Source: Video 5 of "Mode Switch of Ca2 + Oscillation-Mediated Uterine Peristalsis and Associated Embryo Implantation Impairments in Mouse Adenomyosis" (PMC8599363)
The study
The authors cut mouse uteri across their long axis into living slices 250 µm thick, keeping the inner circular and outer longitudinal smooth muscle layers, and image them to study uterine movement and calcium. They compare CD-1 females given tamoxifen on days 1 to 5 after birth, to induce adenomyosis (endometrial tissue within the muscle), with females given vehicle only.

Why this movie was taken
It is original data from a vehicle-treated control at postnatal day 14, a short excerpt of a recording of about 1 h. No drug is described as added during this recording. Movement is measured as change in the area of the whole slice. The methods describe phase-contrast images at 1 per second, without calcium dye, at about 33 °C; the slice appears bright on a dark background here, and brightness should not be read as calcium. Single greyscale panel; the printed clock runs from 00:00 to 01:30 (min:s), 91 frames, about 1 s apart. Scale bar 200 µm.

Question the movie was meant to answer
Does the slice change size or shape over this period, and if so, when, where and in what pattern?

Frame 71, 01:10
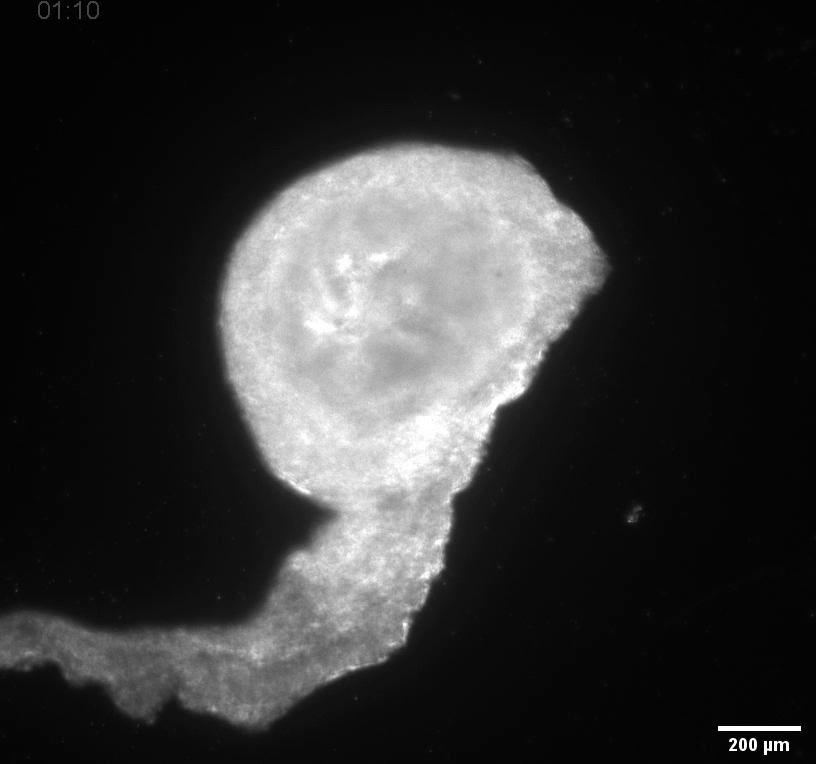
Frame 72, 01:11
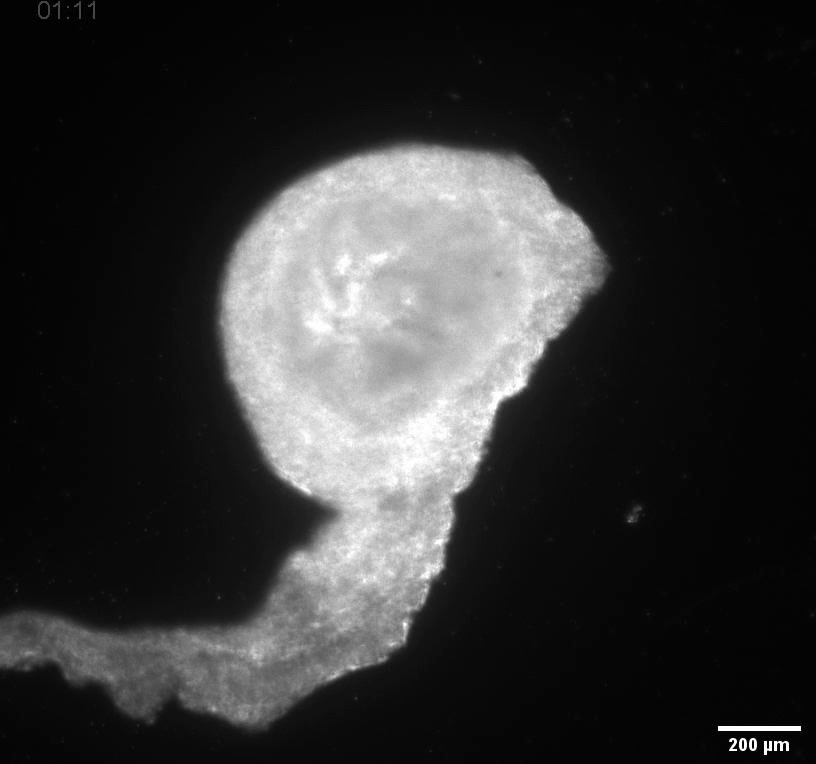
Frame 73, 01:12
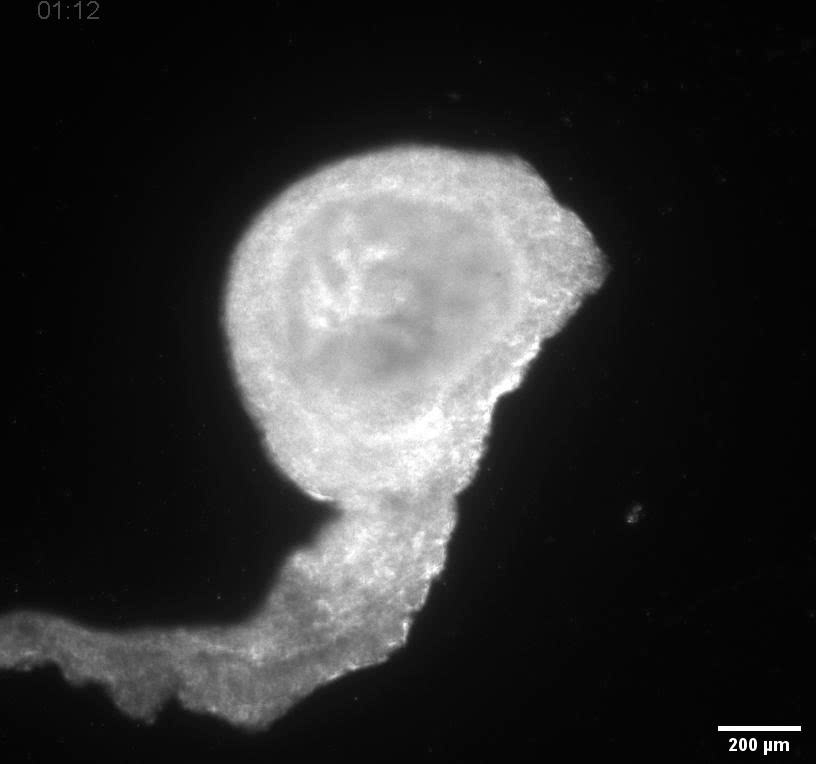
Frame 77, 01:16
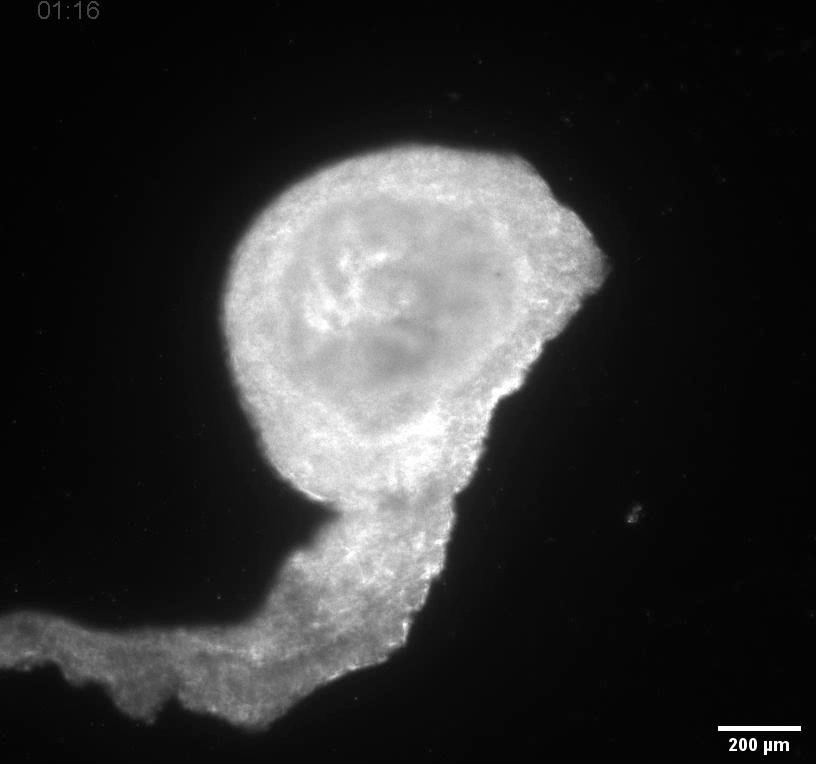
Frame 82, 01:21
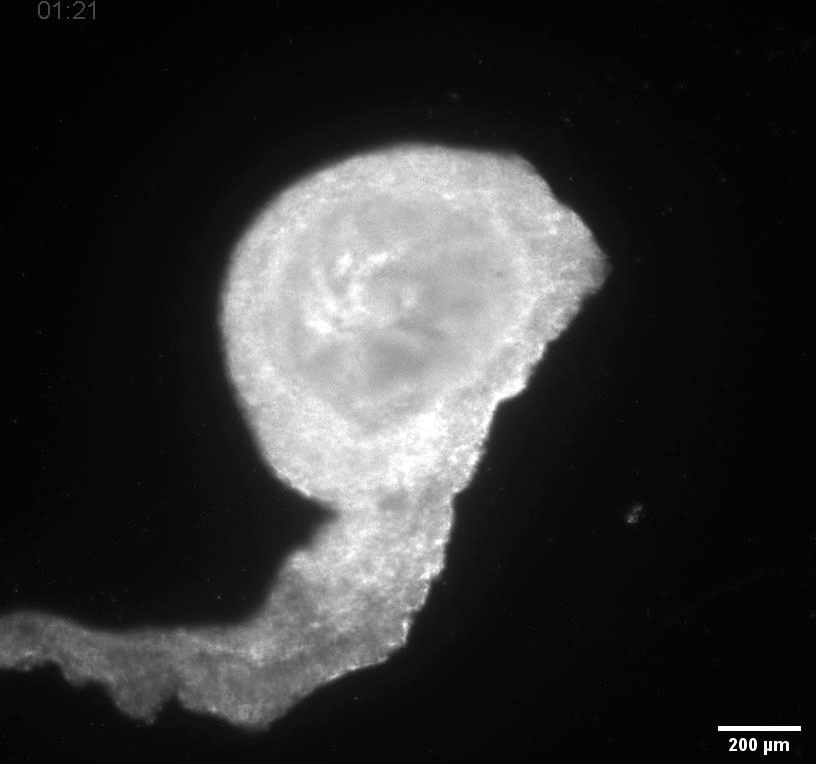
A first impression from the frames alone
A late second squeeze that recruits only part of the ring. Frames: about 7 s after the fifth contraction began, with about 40% of the lost area regained, the ring narrows again within about a second. The shoulder moves in by about 8 µm, the flank away from the notch by about 6 µm and the mesometrial stromal border by roughly 10 to 30 µm. The notched edge moves by only about 4 µm and the opposite rim slightly outward. The walls that usually join late are therefore the strongest here. Established: partly fused twitches arise when a further action potential comes before force has decayed. Inference: a late spike started in, or reached, mainly the mesometrial half, with the opposite wall passively stretched. This would mean that parts of one 0.9 mm ring can be activated separately, through a second trigger site, local re-entry, or the notched side being still refractory. It is a single event.

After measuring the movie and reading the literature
Second squeeze is real, recurrent and already plotted
A slice of mouse uterus squeezes again before it has relaxed in 3 of 5 contractions; the authors already plotted this, and their matching plot is labelled as tamoxifen-treated tissue although the movie is labelled as a healthy control.

Tests that could not be run come first. No calcium or voltage was recorded in this movie, frames are a second apart, the full hour is not available, and my wall-strain attempt failed. So the cause and start site of the second squeeze are untested.

The squeeze itself is real. In the fifth contraction the slice shrinks by 3.0%, regains about 40% of that, then loses 0.6% of its area in one second, frames 78 to 79. The left flank moves in by about 10 um, the shoulder by 7 and the notched flank by 4, while the top bulges out by 3-4. The strap and a floating speck stay still.

It is not a single event: 3 of 5 contractions show a second dip and the other two a shoulder. The wall pattern of event 5 matches second dips 1 and 2 (r=0.84, 0.88) and resembles the main contractions (0.70-0.78), but not the shoulders (0.01, -0.23).

Whether it spares part of the ring is mixed. In event 5 every inward-moving wall ends at 79-118% of its main displacement, and the notched flank moved less partly because it had relaxed less. Against that, in second dips 1 and 2 the notched flank and shoulder took back only 9-26% of what they had recovered, while the left and upper left took back 73-106%; in the shoulders only the upper left re-tightened clearly. So a left-sided bias holds in 5 of 5 events in this one slice. It could be unequal activation, or slow relaxation plus shape coupling; I put these near even.

The source paper already plots the dips. Figure 7B's inset contains each of them: 54 hand-read markers follow my curve with r=0.9993, and a one-frame shift breaks the match. But Figure 7B is tamoxifen-treated, while the legend of Video 5 points to Figure 7A, control. Videos 3 and 4 by eye match Figures 5B and 7A, and Video 6 is fluorescence, so files or legends are probably shifted by one. This slice is then probably adenomyotic, where the paper reports single or occasional multiple contractions; controls show long bursts.

The nearest other paper I opened, PMC4280886, reports uneven calcium and one local contraction within myometrial slices. What remains new is only where around one ring the second squeeze acts, a modest lead. The apparent labelling error is the more useful result.

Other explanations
(1) Second trigger, re-entry or refractory notched wall limiting the squeeze to part of the ring (original reading). For: left bias in 5 of 5 events; right flank and shoulder nearly still in second dips 1 and 2. Against: in event 5 the notched wall moves 3.8 um (well above noise) and reaches 83% of peak; it had relaxed less. Some partial recruitment about 50%; each named mechanism untested.
(2) Uniform second activation, with slow relaxation and shape coupling producing the pattern. For: top moves in as flanks relax and out as they squeeze. Against: upper left overshoots (118%) and right flank barely responds in events 1 and 2. About 45%.
(3) Drift, focus or spliced frame: under 1% (smooth decay afterwards; plotted by authors).
(4) Longitudinal muscle: authors say its force does not decrease slice size. About 5%.
(5) Conduction gap where tamoxifen disrupted circular muscle, if this is treated tissue: about 20% as source of asymmetry, untested.

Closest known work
PMC8599363 (source, opened): same recording, dip plotted in Fig 7B; no sector analysis in the passages read. PMC4280886 (opened by keyword passages): nearest other paper; heterogeneous calcium in myometrial slices, and in one cycle a local contraction that did not cross the whole slice; differs in being a local field, before rather than after the global contraction. Left as new: only the wall distribution of second squeezes around one ring. Search abstracts only, not opened: PMC13134432, PMC6046083, PMC11180618, PMC10973447, PMC6002389.

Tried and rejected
Dense optical-flow wall strain, the test that would separate active shortening from passive motion, gave implausible 15-20% strains of alternating sign and was not used; so that test is missing. A top-first sequence looked like travelling activation, but the top moves in whenever flanks relax: ambiguous. Ray at 40 degrees jumped and 95-115 degrees lies along the strap; excluded. Video 3 sector maps (r 0.5-0.9) are noisy near its stalk. Pseudo-colour calcium maps saturate and use fixed sectors on moving tissue. My first draft said the same sector ranking held in events 1 and 2; in event 1 the right flank and shoulder swap, so that is corrected.

